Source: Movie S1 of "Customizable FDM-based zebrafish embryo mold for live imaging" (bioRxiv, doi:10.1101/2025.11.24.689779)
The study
The authors design 3D-printed molds that press embryo-shaped wells into agarose. Anaesthetised zebrafish embryos are placed in the wells in a dorso-ventral, head-down position, covered with 0.2% agarose, and filmed live from the brain side by spinning-disk confocal microscopy.

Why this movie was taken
It is a test of the mounting method on a living embryo, Tg(fli1a:GFP); Tg(gata1a:DsRed), kept in PTU to block pigment. Cyan marks vascular endothelial cells (fli1a:GFP); red marks erythrocytes (gata1a:DsRed). The parts are shown one after another, with title cards. Part A: the developing brain, 25x objective, 82 µm stack, one frame every 20 min overnight (32 time points in the matching figure), scale bar 40 µm; the card says acquisition started at 54 hpf, while the figure legend says 56 hpf. The later part appears to be the 63x close-up taken after the overnight session: 10 µm stack, one frame every 2 min, scale bar 20 µm, its own clock at top left. The matching figure panels are maximum intensity projections.

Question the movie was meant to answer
What do the brain vessels and the red cells do over time at each magnification, and how steady are the embryo and the image during filming?

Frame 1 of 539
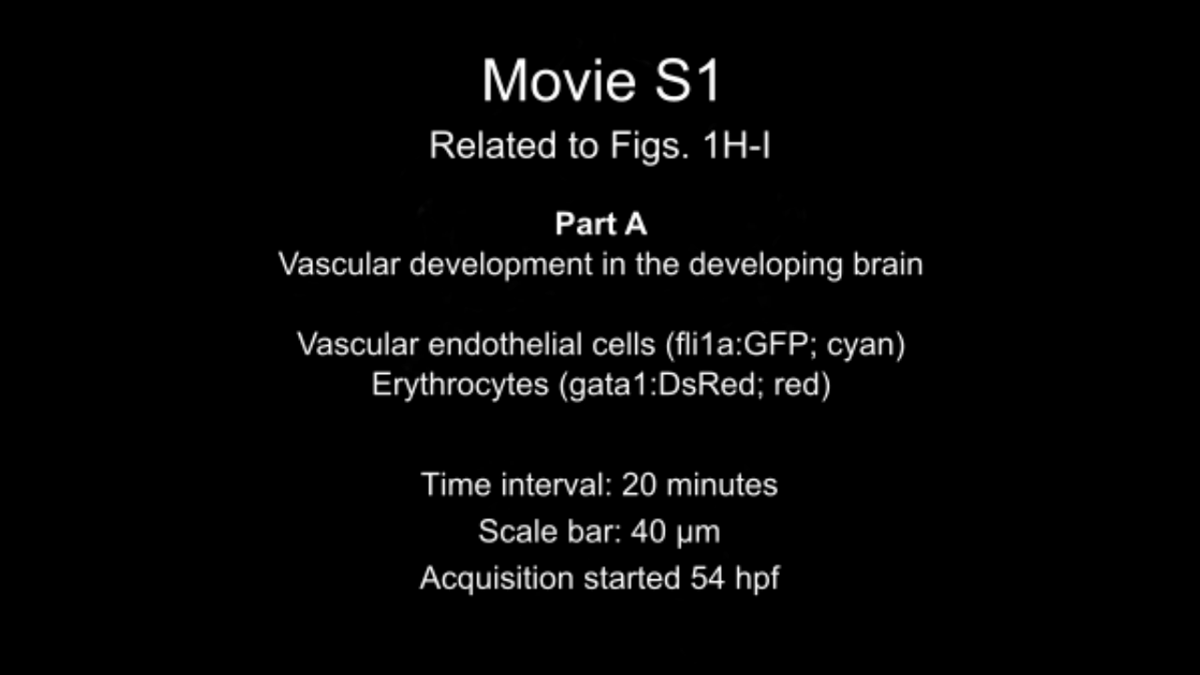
The system is the blood supply of a living zebrafish brain on its third day, when endothelial vessels are still extending into neural tissue that already has circulating blood. The endothelial cells, reported by fli1a:GFP, form the vessel walls. Erythrocytes, reported by gata1a:DsRed, are mostly primitive, nucleated cells at this age, and the heartbeat pushes them through any vessel with an open lumen.

In other zebrafish work, brain vessels grow by sprouting: Vegf and Wnt signals from neural tissue guide tip cells, which extend filopodia, fuse with neighbours and open lumens. Flow then helps decide which connections are kept and which are pruned. Red cells inside a vessel therefore indicate that it is perfused, although an empty-looking segment could simply have held none during the scan.

Sampling every 20 min overnight suits growth and remodelling, but red cells cross the field in seconds, so successive frames will show different cells. The series also tests whether the head-down embryo stays still, since growth, drift and tissue expansion can all displace vessels.

No tissue is visible yet. This title card gives the start as 54 hpf (56 in the legend), so the state of the vessels and flow remains to be seen.

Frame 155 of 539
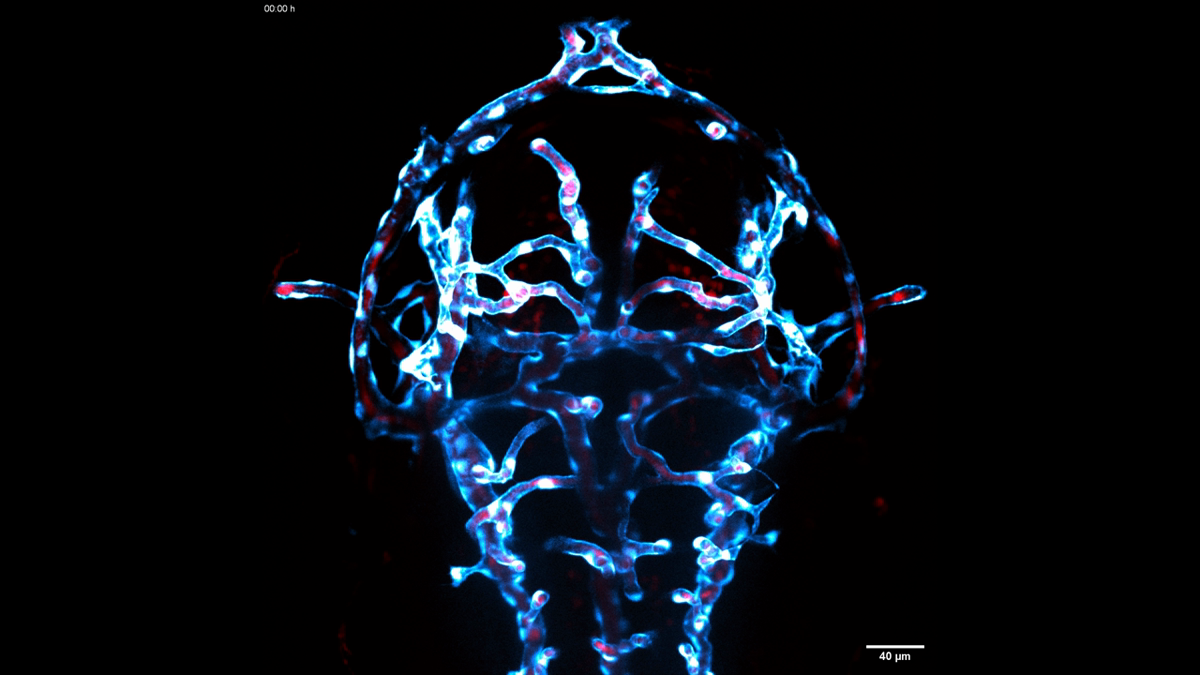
The brain already has a largely perfused, roughly bilateral network at the start of the series. Endothelial cells line two lateral veins, probably the primordial hindbrain channels, which flank a midline trunk that fits the basilar artery. Thinner vessels arch between them, as central arteries do. Farther forward, the trunk forks into a ring resembling the arterial ring at the brain base, and long veins arch around the midbrain.

DsRed signal lies inside even several narrow arches, so their lumens are open and admit erythrocytes. It is dimmer and smoother in the midline trunk, perhaps because that vessel is deep and its cells move fast.

The network is still incomplete and differs between sides. Spiky endothelial ends laterally may be sprouts with filopodia. Rounded ends holding erythrocytes more likely belong to perfused vessels turning out of the 82 µm stack. DsRed spots outside outlined walls remain unexplained. This is the baseline, so growth and embryo stability cannot yet be judged.

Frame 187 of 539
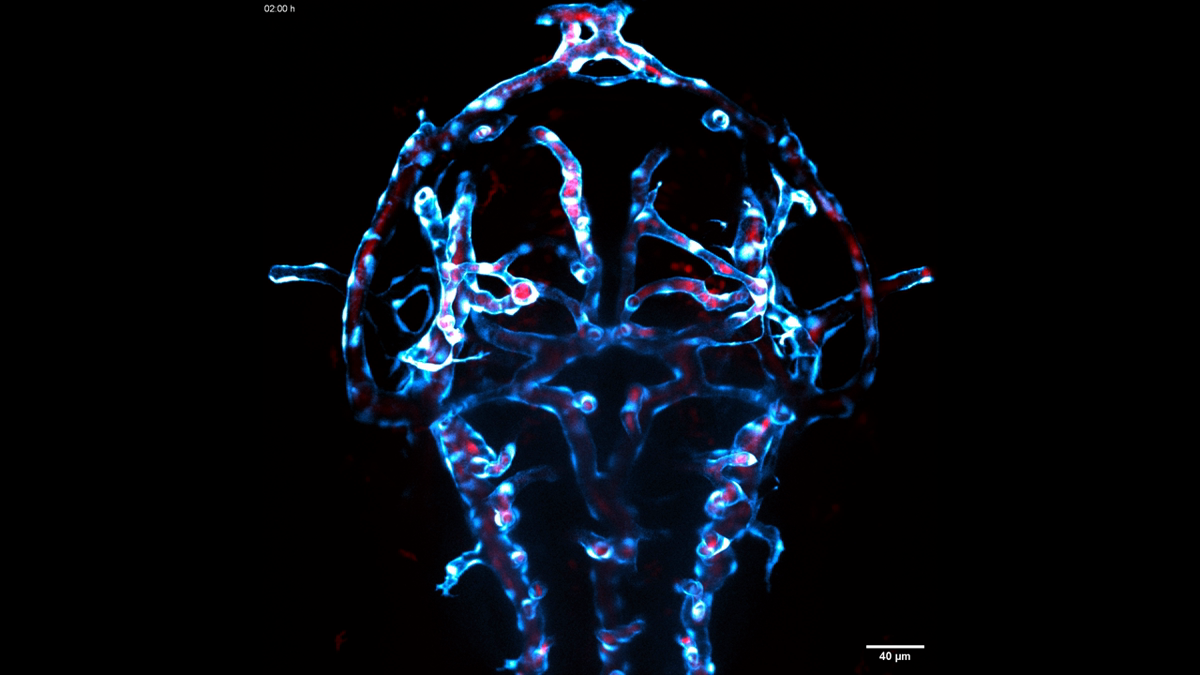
The hindbrain arteries are most likely leaving the imaged depth rather than being pruned, as the brain rises gradually through the stack by growth, settling or both. Several arches lose their spans on both sides over the first hour, leaving rounded stumps that still hold erythrocytes, while the deep fork of the basilar trunk becomes clearer. Pruning would more likely remove segments one by one, as endothelial cells retract. The midbrain arches also lose signal at their crests, and the bright, erythrocyte-filled knob on one arch is probably a vessel seen end-on.

Some endothelial cells may be truly sprouting: the spiky branches lateral to the hindbrain lengthen, and a thin process reaches out beside one midbrain vein, though the depth shift could expose both. One spiky midbrain end, a possible sprout earlier, now shows an open ring, so it has a lumen there.

DsRed patterns keep changing inside vessels, fitting continued circulation. The head shows no sudden jump sideways; its slightly wider outline could be growth or a deeper view.

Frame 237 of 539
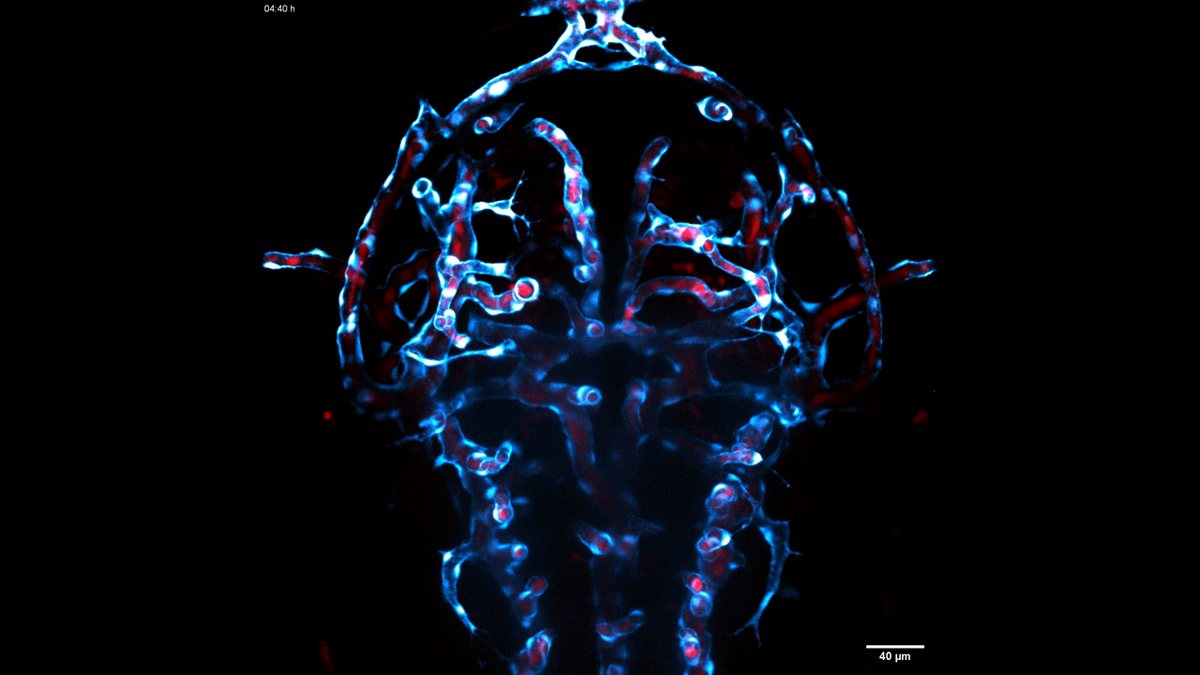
Endothelial sprouting is now convincing: tip cells extend in different directions while nearby vessels stay almost in place, which the depth shift alone would not produce. A new process emerges beside one lateral midbrain vessel by 03:00, heads toward the midline, and by 04:00 bears a fan of filopodia, typical of guidance-cue sensing. Its root looks blunt and partly separate from that vessel, so its parent may lie outside the stack.

On the opposite side, sprouts from the oblique and lateral vessels reach for each other. An upper contact forms by 03:00, thickens, and has retracted by 03:40, while a lower bridge persists. This suggests anastomosis with selection among trial contacts, but DsRed cells fill only the parent vessels.

The paired sprouts lateral to the hindbrain each advance roughly 30–40 µm rearward. Their similar pace suggests shared regional cues, probably Vegf among them. The process near the midbrain base also lengthens medially.

One small midbrain loop loses its link to the erythrocyte-filled knob, by pruning or leaving the stack. A branched DsRed-positive cell lies outside the vessels near the new process, possibly a phagocyte holding erythrocyte remains. The fli1a:GFP signal fades smoothly, probably by bleaching, so dimming alone is not vessel loss. The head drifts forward without jumping.

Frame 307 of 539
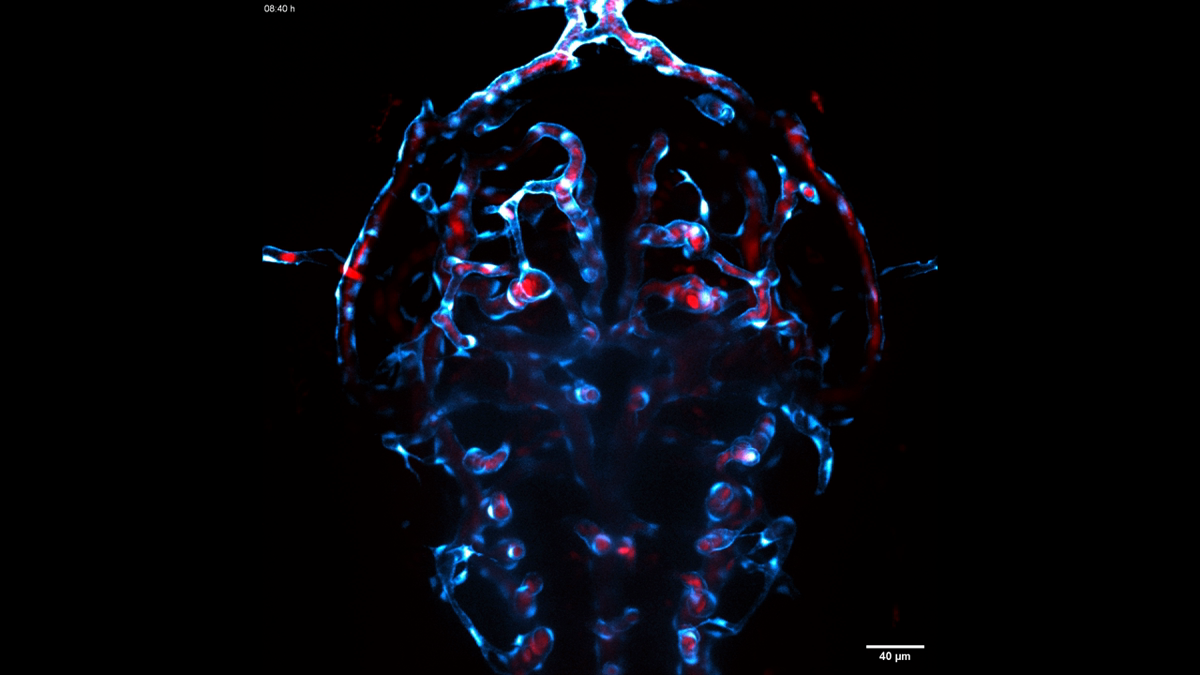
The midbrain sprout has turned from a searching tip into a connector that appears to join two vessels, the sequence expected of anastomosis. Its endothelial process branches and extends toward the erythrocyte-filled knob by about 06:00, apparently meeting it by 06:40. A second, filopodium-like branch reaches the medial midbrain vessel by 07:20. This link then widens from the medial vessel's end, as a wedge at 08:20 and a hollow-looking sleeve at 08:40, so endothelium from both sides may be building it. A third process leaves the lateral midbrain vessel at about 06:20, fans out filopodia and approaches the connector by 08:20–08:40. Paired walls suggest lumens opening, but no clear train of DsRed cells crosses, so through-flow is unproven.

The paired hindbrain sprouts curve inward and seem to meet vessels along the lateral channels, the left slightly earlier. Meanwhile, new sprouts grow forward from the opposite oblique vessel and rearward beside the anterior hindbrain, so exploration continues as connections form.

The knob widens, as does its counterpart on the other side, perhaps through dilation or a more oblique view. The process near the midbrain base appears to touch an erythrocyte-filled stump by 06:20, then thins to a remnant by 08:40. fli1a:GFP keeps fading throughout the head, so dim loops are weak evidence of vessel loss. Forward drift ends by about 07:00.

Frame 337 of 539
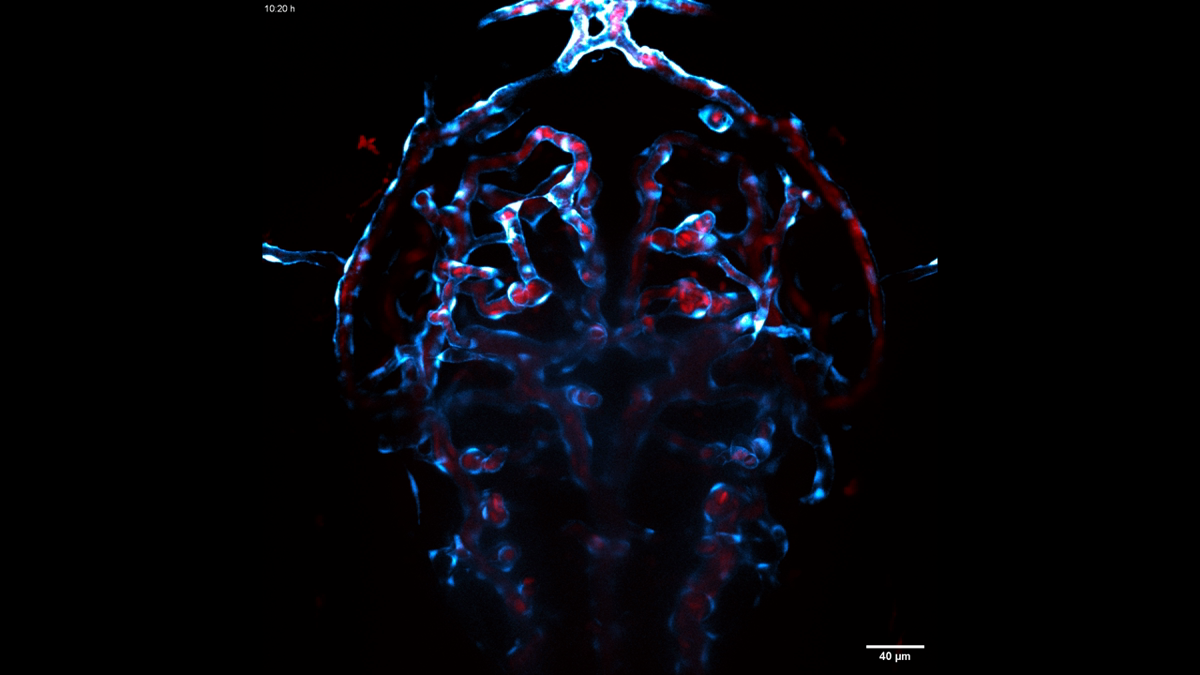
One limb of the midbrain connector now admits blood: the descending endothelial branch begins widening at about 09:00, and by 09:20 several DsRed cells lie along it toward the knob. Its lumen is therefore open, although 20 min sampling cannot show flow direction or exclude filling from one end. The third process, from the lateral vessel, meets the upper connector and becomes a double-walled limb by 10:20, with no clear DsRed cell inside.

Meanwhile, the bridge to the medial vessel has narrowed to a thread by 09:00 and stays thin at its middle, but its medial end remains a wide pocket that holds DsRed signal from 09:40. It may be a sleeve that recoiled, a lumen not yet joined across the gap, or early pruning, which in zebrafish midbrain starts with gradual thinning and goes on to collapse (PMC3419171).

The forward sprout on the opposite oblique vessel vanishes between 09:00 and 09:20 while its neighbours stay in place, so it probably retracted; its base later bulges with erythrocytes.

Thin-walled, erythrocyte-filled spans become visible across the anterior midbrain, completing one arch by 10:00. They were not seen at the start and show no sprouting tip, so they probably entered the imaged depth already perfused. Over the last hour the hindbrain loses about half its signal and its paired loops drop out, while the midbrain hardly dims, so a head tilt or depth change is likelier than widespread vessel loss.

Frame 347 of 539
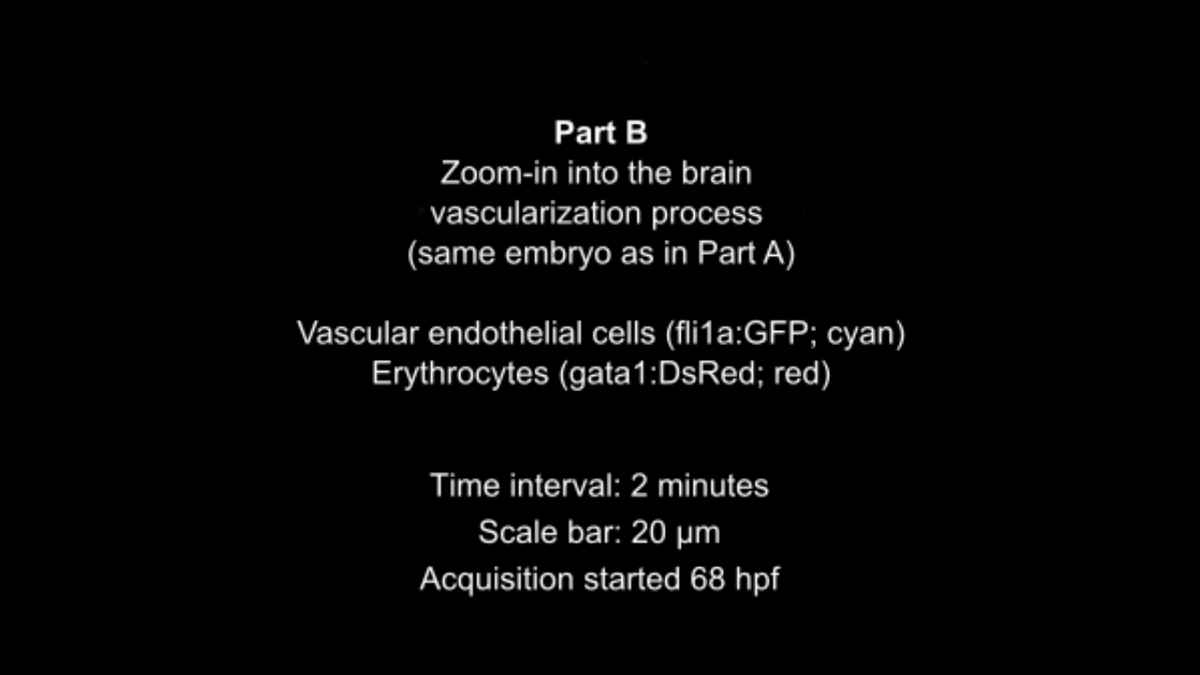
The brain vasculature is out of view here, because this card separates the overnight series from a close-up of the same embryo. When last seen at 10:20, the midbrain connector was uneven: its descending endothelial limb held DsRed cells down to the erythrocyte-filled knob, while its link to the medial vessel was still a thin thread running into a wider pocket.

The embryo is now given as 68 hpf. Counting from 54 or 56 hpf, roughly 1.7 to 3.7 h passed unobserved, long enough for that thread to regress or reopen, since endothelial bridges here formed and thinned within one to two hours.

Sampling every 2 min should resolve filopodial extension and retraction and changes in endothelial shape that 20 min intervals missed. Erythrocytes will still mostly move too fast to follow unless they are slow or trapped. The stack is probably only 10 µm deep, so a vessel that seems to end may simply continue outside it.

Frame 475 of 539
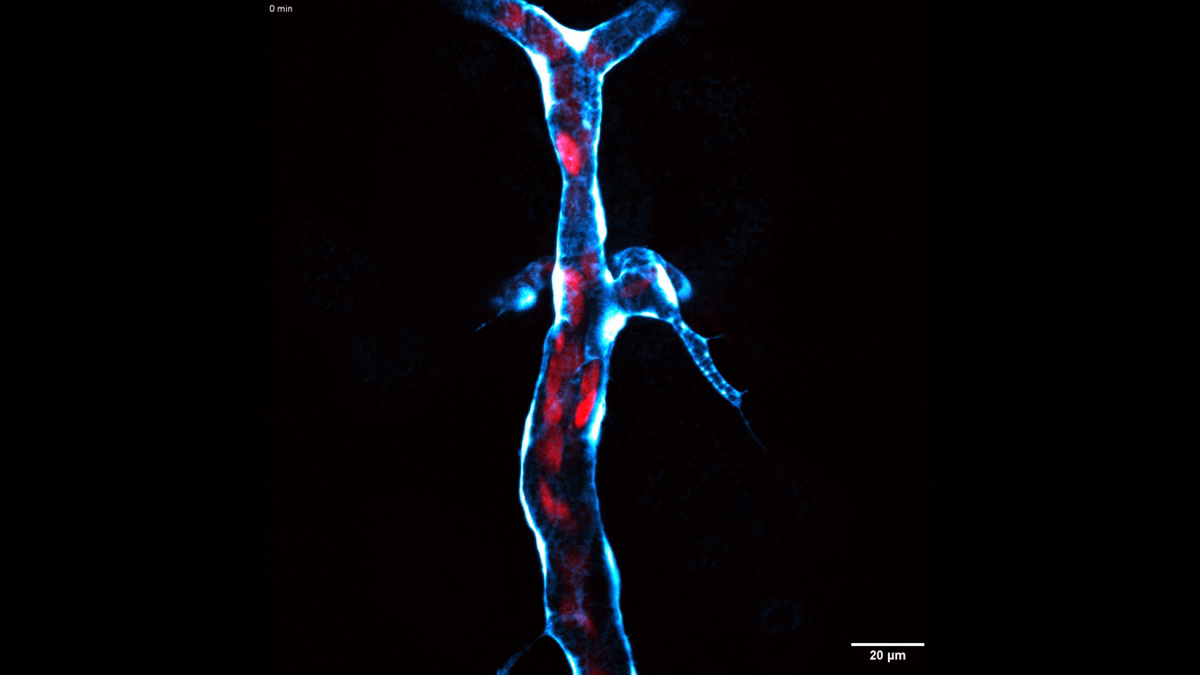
The close-up shows a large perfused trunk that is still producing new sprouts at 68 hpf. Its midline course and forward fork suggest the basilar artery, so it probably cannot tell us what became of the midbrain connector.

Endothelial cells form thin walls around a lumen roughly 10–20 µm wide, thickening at the fork and branch points, probably where cell bodies sit. Erythrocytes occupy the trunk, the fork and the base of a side branch, so blood reaches these segments. Two sharply outlined cells beside a thin endothelial fold may be slow or trapped, while the fainter ones could be moving or deeper.

From that branch, an endothelial sprout extends about 30 µm and ends in a long filopodium. Dark compartments within it could be vacuoles or an early lumen, but no DsRed cell has entered. The opposite branch also bears a filopodium, although its blunt end may simply leave the 10 µm stack. This is a new baseline, so growth cannot yet be judged.

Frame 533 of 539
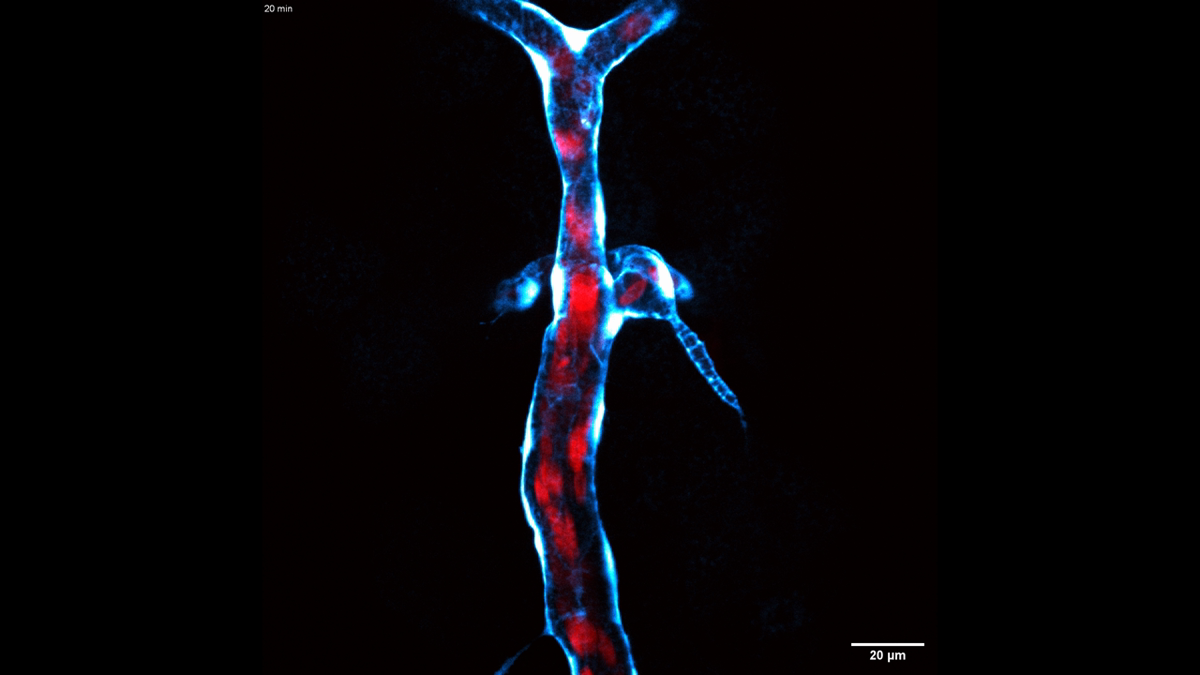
The endothelial sprout is reshaping its interior rather than advancing. Its small distal compartments give way to one swollen chamber about 7 µm long at 4 min, which lengthens to about 16 µm by 10 min. The tip end then subdivides from 14 min, while the largest chamber lies nearer the base at 16–18 min, before small compartments again line the sprout at 20 min. In other zebrafish vessels, isolated luminal pockets could come from collapse of an open tube, local hollowing between cells or vacuoles inside a cell (PMC8380458); blood pressure pushing membrane inward is another route. Fluid shifting along the sprout could explain the change in position. No DsRed cell enters, so a connection to the bloodstream is unproven.

The tip withdraws its long leading filopodium over the first 6–8 min and extends another, on a more rearward course, by 14 min. The sprout body gains less than about 1 µm overall, suggesting continued probing of its surroundings.

Erythrocytes change position in every frame, and some appear streaked or striped, as expected if they move during the scan. The two sharp cells noted earlier were therefore probably passing or slow, not stably trapped. A DsRed cell briefly appears in the opposite branch too, so its lumen is accessible.

The trunk walls hold their place, and their calibre to within about 1 µm, over 20 min, showing that the embryo is very steady.

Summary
The zebrafish brain is supplied by an already perfused network that endothelial cells extend while blood circulates. At the start of the overnight series, erythrocytes fill the lateral veins, basilar trunk and many thin arches. By 02:00, sprouts lie beside the hindbrain, and they advance rearward until about 04:40. From about 03:00, a midbrain tip cell extends toward the midline and fans out filopodia. Its branches appear to reach an erythrocyte-filled vessel by 06:40 and the medial vessel by 07:20, and a later process from the lateral vessel joins them. The hindbrain sprouts also seem to meet vessels, visible as paired loops at 08:40. Elsewhere, contacts and sprouts are lost, one by 03:40 and one by 09:20. By 09:20, erythrocytes lie in one limb of the midbrain connector while another link has thinned to a thread, so connections form and mature unequally. Flow may contribute to this but was not measured.

In the 68 hpf close-up, the probable basilar artery carries changing sets of erythrocytes for 20 min. Its side-branch sprout repeatedly reshapes its internal compartments and filopodia with little net advance.

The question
The movie answers partly. Vessel behaviour is clear: sprouting and apparent anastomosis overnight (frames 187–337), and filopodial and luminal remodelling in the close-up (frames 475–533). Red cells show which vessels admit blood, but 20 min and 2 min intervals cannot give speed or direction, and fusion and through-flow remain unproven. Sideways stability is good overnight, with no sudden jumps. The midline vessels shift forward by about 10–16 µm until about 07:00, then settle or slip back slightly; vessels near the eyes move farther, so growth or tilt contributes as well as drift. Depth is less steady: hindbrain spans leave view early and again at the end, while new perfused spans enter view in the midbrain (frames 187, 337), suggesting tilt, settling or growth. fli1a:GFP also loses more than half its signal, probably by bleaching, so fading alone cannot show vessel loss. Over 20 min, trunk position and calibre hold very steady. One embryo without another mount cannot show that the mold is better.

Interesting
1. The side-branch sprout changes from several compartments to one long chamber and back within 20 min, and the largest chamber moves toward the base. This could be reversible lumen formation by vacuoles, by hollowing between cells or by pressure-driven membrane inflation. I am fairly sure of the shape change, unsure of the mechanism. Membrane and junction reporters, an injected plasma tracer and brief slowing of the heart would separate these.

2. The midbrain connector gains erythrocytes in one limb after its medial link has thinned to a thread, though the medial end of that link stays wide. Flow competition may select which connection survives, but recoil, a lumen not yet joined or depth change is possible; confidence is low to moderate. Fast imaging of flow, deeper stacks and laser blockage of the perfused limb would test whether the thread then reopens.

3. The sprouts on the two sides of the hindbrain advance at similar pace and form similar loops, suggesting shared regional cues. I am fairly confident of the symmetry, unsure of its cause. Repeating in several embryos, with a Vegf or Wnt reporter and local inhibition on one side, would test this.

